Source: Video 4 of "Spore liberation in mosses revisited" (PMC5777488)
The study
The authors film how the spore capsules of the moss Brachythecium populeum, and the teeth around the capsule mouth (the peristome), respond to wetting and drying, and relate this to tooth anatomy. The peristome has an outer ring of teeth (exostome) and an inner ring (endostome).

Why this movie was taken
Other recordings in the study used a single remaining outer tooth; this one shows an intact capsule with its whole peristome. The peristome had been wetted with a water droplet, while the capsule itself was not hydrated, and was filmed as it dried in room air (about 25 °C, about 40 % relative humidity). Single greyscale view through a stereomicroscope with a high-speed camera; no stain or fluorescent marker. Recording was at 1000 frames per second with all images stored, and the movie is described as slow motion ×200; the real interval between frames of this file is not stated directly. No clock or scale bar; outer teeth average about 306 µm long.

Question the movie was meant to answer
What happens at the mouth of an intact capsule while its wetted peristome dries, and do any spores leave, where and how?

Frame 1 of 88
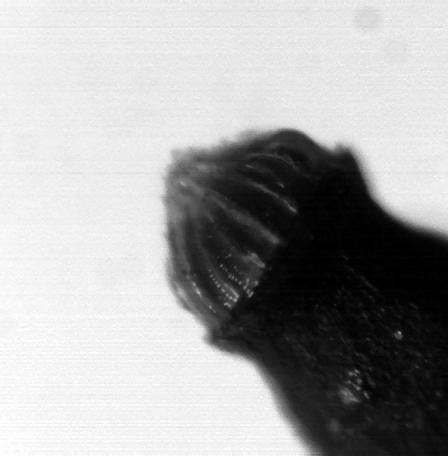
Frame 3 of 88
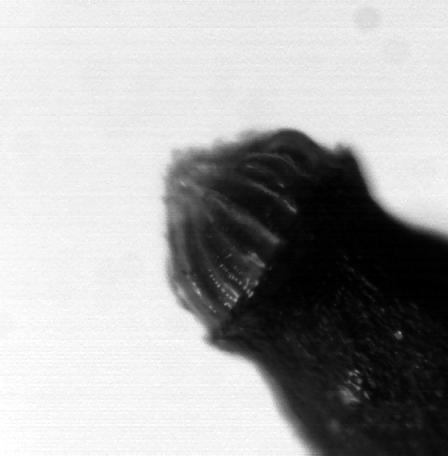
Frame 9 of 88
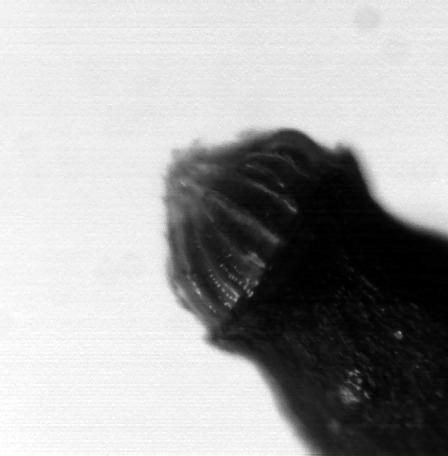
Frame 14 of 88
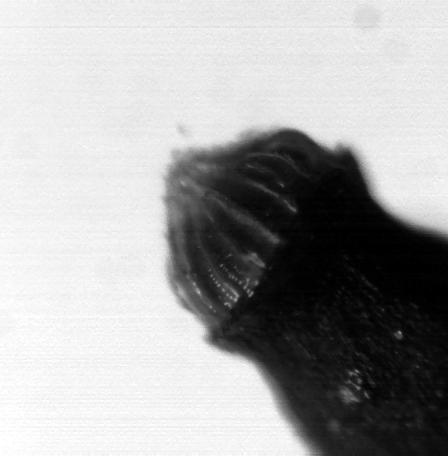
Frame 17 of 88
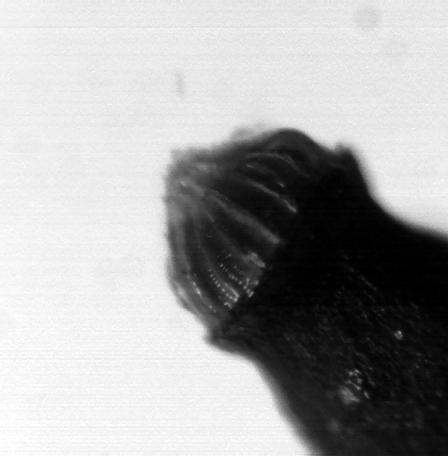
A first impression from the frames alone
A closed, recently wetted peristome sheds probable spores repeatedly from one stretch of margin, with no visible tooth flick. Seen: a first particle (free by frame 14), a multi-lobed clump with a trail (detached by 22), a small grain (free by about 38-41) and a short train (61-80) all leave from one short stretch. The ridges, cross-wall rows and bowed tooth keep their places. Known from related work: wet teeth close the mouth and drying teeth flick outward, so a closed dome is not expected to lose spores. Inference: a third, leak-like or surface-shedding mode exists alongside wet closure and flick ejection. The source could be spores stranded on the teeth or a hidden gap beside the bowed tooth. The grains are spore-sized but not identified.

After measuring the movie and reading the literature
Closed moss capsule sheds spores without tooth flick
In one 88-millisecond film, spore-sized grains and one clump leave the closed-looking mouth of a drying moss capsule with no visible tooth flick; the authors already reported this as spores "sifting" out, though all six tracked particles move faster than settling spores should.

Airflow was not measured, the far side was not filmed and the grains were not identified, so the cause of the motion is inferred. Everything below rests on one capsule, one 88 ms clip and six tracks.

A moss capsule holds its spores behind teeth that close when wet and flick outward on drying. The first reader saw grains leaving a closed-looking dome and proposed a third, leak-like mode. The observation holds; as a discovery it does not.

A first grain, a lobed clump with followers, a second grain and a later train leave one stretch of upper margin. Fig. 9 fixes about 1 ms per frame and 2.42 µm per pixel. The sharper grains measure 16-19 µm in minor width, like spores in Fig. 10D. The specimen sways by about 2 µm; relative to it, tooth regions move at most about 0.12 µm in the image plane, except an apex step of 0.4 µm that is probably contamination by a departing grain.

The clump rests outside, beside the bowed tooth, in frame 1; it and two grains, 3 of 6 tracks, travel along the margin before lifting. This favours spores already on the surface, but a gap behind the bowed tooth could have fed them.

All six reach 54-85 mm/s, against 7-12 mm/s settling for 15-20 µm grains. A fall-with-drag model at 15-25 µm misfits six of six; exponential departure fits six of six with one more free parameter. Against a strong claim, only 8 of 31 acceleration steps exceed g, drag-free fall fits three tracks to 2-4 µm, and rates differ threefold, so no single steady flow explains all. Speed was not shown to be independent of size. Moving air is the likeliest driver; electrostatic attraction is not excluded; holder shaking is too weak.

No other movie can replicate this. 2A and 2B show a stripped tooth, and my search there was invalid; 3B is too slow but shows the same closed dome before the flick.

The paper states that, besides flicking, spores sift through the teeth once the outer ring begins to open, and prints this clump as Fig. 9. It proposes that a droplet brings spores onto the teeth. A 2022 review describes "puffs of spores sifting from a closed capsule". The peristome was drying and the capsule never hydrated, so wet closure is not contradicted. Wind dominance is known in another moss.

What is left is a small refinement: surface travel and over-fast flight. A two-sided film with smoke and a draught shield would test it.

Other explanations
1. Gravity sifting through slightly opened teeth (authors' wording). For: their text and caption; 23 of 31 acceleration steps do not exceed g; drag-free fall fits three tracks to 2-4 µm. Against: requires image-up to be down; with drag at spore size it fails 6 of 6; no opening resolved. As driving force 0.12; a hidden or sub-resolution gap as part of the source 0.4.
2. Hidden far-side flick. For: one side seen; blob appears abruptly at frame 62, clump extends from behind the bowed tooth at frame 14. Against: 6 of 6 speed up away from the surface, whereas a flick launches fast and then slows. 0.08.
3. Electrostatic pull. For: speeds rise away from the capsule. Against: needs an off-frame attractor; no direct evidence. 0.15.
4. Holder vibration. Sway at most 0.03 m/s². Below 0.03.
5. Debris. For: not identified. Against: size, lobed clump, authors' identification. 0.07.
6. Artefact, splice or drift. Against: continuous tracks, smooth rigid sway, no frame-difference spike. Below 0.02.

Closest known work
Nearest: PMC5777488 (opened), same movie and phenomenon, called "sifting" and separate from flicking; it says the teeth are starting to open, while I resolve no opening in this view.
PMC9039801 (opened by keyword): 2022 review describing this work as "capturing puffs of spores sifting from a closed capsule using high-speed video".
PMC10656297 (opened): Regmatodon, few spores from peristome movement alone, 124 times more with wind. Same: wind dominates. Differs: specialised peristome, counts not tracks.
PMC6303758 (opened by keyword): cites Brachythecium rutabulum teeth starting to open at 87 % humidity; no trajectories.
Left as new: only the kinematics (surface travel in 3 of 6, speeds above spore settling in 6 of 6) and a bound on in-plane tooth motion, from one clip.

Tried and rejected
Phase correlation understated sway. A first Lucas-Kanade script failed its control through a sign error and was discarded; the corrected one passed. A 0.25 px bowed-tooth step was rejected as clump contamination. Particle search in 2A/2B invalid. Size-independence of speed: not shown (rho = 0.54, p = 0.27, n = 6). "Acceleration above g" as a general claim dropped: 8 of 31 steps, and clearly by fit only in P1. A check gave P1 4 of 5 steps above g; a check, without its last point, 3 of 4. A single steady flow field dropped: rates differ threefold.

